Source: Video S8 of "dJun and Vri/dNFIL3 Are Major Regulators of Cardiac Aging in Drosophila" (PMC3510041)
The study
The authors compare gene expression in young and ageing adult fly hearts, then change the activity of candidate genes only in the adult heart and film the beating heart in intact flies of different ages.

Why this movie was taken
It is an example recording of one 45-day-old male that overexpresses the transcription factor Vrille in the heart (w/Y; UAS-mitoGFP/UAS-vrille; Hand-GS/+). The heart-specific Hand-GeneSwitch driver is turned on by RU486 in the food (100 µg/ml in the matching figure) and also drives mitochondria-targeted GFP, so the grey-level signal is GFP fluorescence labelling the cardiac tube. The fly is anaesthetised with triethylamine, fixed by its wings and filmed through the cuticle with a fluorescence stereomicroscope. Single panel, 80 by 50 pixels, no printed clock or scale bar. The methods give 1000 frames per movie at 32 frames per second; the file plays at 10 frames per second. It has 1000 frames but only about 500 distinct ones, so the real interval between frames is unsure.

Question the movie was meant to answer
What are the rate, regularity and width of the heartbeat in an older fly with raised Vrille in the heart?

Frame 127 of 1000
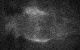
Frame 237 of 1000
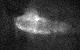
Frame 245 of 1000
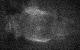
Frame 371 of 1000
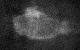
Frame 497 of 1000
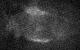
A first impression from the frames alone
Beat timing corrects itself: long intervals are usually followed by short ones, and the 50 beats drift little from an even count. Using the onsets in the notes, 12 intervals are about 26 frames or longer, and 9 of these are followed by one of 18 frames or less (for example 357 then 373, 405 then 421, 723 then 739). The exceptions follow 548, 781 and 885. Neighbouring intervals correlate at about -0.4. Onsets stay within roughly -16 to +10 frames of an evenly spaced train with a 20-frame mean. If independent intervals with this scatter (SD about 5.6 frames) simply added up, a wider wander would be expected. The irregularity therefore looks like jitter around a steadier clock, or like recovery after a pause, rather than a pacemaker that restarts afresh at each beat. Inference: a stable oscillator whose output reaches the muscle with variable delay, rivalry between pacemakers at two ends, or channel recovery that makes the beat after a pause come early. Standard irregularity measures for ageing fly hearts, such as interval SD, would miss this order.

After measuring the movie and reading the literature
Irregular fly heart beats partly correct their timing
In one old fly with extra Vrille protein in the heart, a longer wait between beats tended to be followed by a shorter one, so its irregular beats drifted less than random timing would allow, but five other flies did not clearly show this and the cause is untested.

The tests that would settle the cause, more Vrille-overexpressing flies, longer recordings, and voltage or calcium at both ends of the heart, cannot be run here. What follows concerns one fly and 48-49 intervals.

The heart beats slowly and unevenly, with waits from 12 to 32 frames. Contractions are much alike in length; nearly all the unevenness lies in how long the heart stays relaxed. Are those waits in random order?

They are not. Timed with one landmark, successive intervals correlate at about -0.42, matched by at most 4 in 1000 shuffles, at every threshold tried. Four heart regions agree, and timing error is over ten times too small to create the effect. Sums of five intervals vary only 0.36 as much as shuffled ones, and the beats stray less from even spacing (p 0.01-0.03). So the observation stands. Against it: the count of long intervals followed by short ones (9 of 14) is only suggestive (p 0.13), sums over ten or more beats are borderline (p 0.06), and the second half alone is not significant (-0.27, p 0.15).

Fig. 3A shows the first ten seconds of this very recording: sixteen onsets line up almost perfectly. That fixes the clock at about 31 s and argues against distorted timing. The pattern is visible there, but the paper summarises rhythm as period and SD/median, which are blind to order.

Its meaning is less sure. Models with memory beat independent intervals, while a perfect metronome does no better than independence, and wander still accumulates. A steadier oscillator with variable delay fits slightly better than recovery after a pause, not decisively. Premature beats followed by pauses remain possible; ectopic beats increase in old fly hearts (PMC4087024). Two competing pacemakers are untested, since spread along the visible heart outruns the sampling.

None of five other movies showed it at the default setting, though simulation says S8-like order would have been detectable. This is not a clean absence: S9 turns negative after detrending (down to -0.32, p 0.004) but is undersampled, S4 changes with threshold, and S2 and S3 each show reduced variance at one setting. I therefore cannot tie the order to Vrille, to slow beating, or to this fly.

Short-long ordering is familiar in cardiac rhythm, as established knowledge. I found no report of negative serial correlation in adult fly beats; in pupae, positive long-range correlation is reported (PMC4989149). It is a modest finding in one heart: a new case of a known kind.

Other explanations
1. Premature (ectopic) beats with pauses, or grouped beating such as bigeminy, about 25%. For: sequences such as sLsLsL and ssL; ectopic beats rise in old fly hearts (PMC4087024); a notched, possibly double contraction at frames 157-163. Against: no strict alternation, intervals spread over 12-32 frames, contraction brightness CV 2%, though brightness may saturate. Longer preceding intervals went with slightly stronger contractions (rho 0.29, p 0.049), which mildly favours this rival. Not excluded.
2. Two pacemakers at opposite ends: untested. Right-left onset lag about -0.08 distinct frame; did not track preceding (rho 0.20, p 0.16) or following interval (rho -0.12, p 0.40). Sampling of 62 ms is too slow and only part of the heart is in view.
3. Chance after choosing a statistic, about 12%. The second half alone is not significant; the part after the first 10 s gives -0.42, p 0.009.
4. Timing error, dropped or doubled frames, about 2%: error over ten times too small, and the first 10 s matches the published strip.
5. Filling or stretch triggering the next beat: PC1 just before a beat does not predict the next interval (rho -0.03); PC1 plateaus in diastole, so this is a weak test.

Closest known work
Nearest in flies: PMC4087024 (opened, passages): old adult fly hearts show more ectopic beats and asystoles. Same: irregular rhythm with pauses in ageing flies. Differs: counts events; no order of successive intervals in the passages read. Left as new: the measured negative lag-1 correlation and reduced drift, in one fly.
PMC4989149 (opened, passages): DFA of fly pupal heartbeat, exponent 0.85 control, 0.77 with SERCA knockdown, 6-500 beats. Same: temporal order of fly beats. Differs: positive long-range correlation, pupae; here negative at lag 1 in an adult.
PMC6403385 (opened, passages): Poincare/DFA of human ECG and stem-cell heart cells; lag-1 r for cell beat intervals -0.02 to 1.00, median 0.85. Opposite sign.
PMC5684290 (opened, passages): in a model of coupled heart cells the steadier cell dominates. Possible mechanism only.
PMC4337365 (opened, passages): review of pacemaker-cell clocks and exit block. Background.
PMC5459509 (opened, passages): fly hERG/KCNQ mutants, arrhythmia index; no interval order in passages read.
PMC9541716 (opened, term search): no match for negative or autocorrelation terms.
PMC12905712 (abstract only): sinoatrial exit block with grouped beats in a patient.

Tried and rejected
Measurement jitter and quantisation; threshold choice; slow trend; domination by longest pauses; previous diastole setting next contraction duration (rho 0.09, p 0.53); pre-beat width setting next interval (rho -0.03); left-right lag as a pacemaker marker (below resolution); a perfect clock (AIC as poor as independence). The 9-of-12 count was rejected as evidence on its own. The negative S9 values after detrending are reported but not counted, because that heart is undersampled.

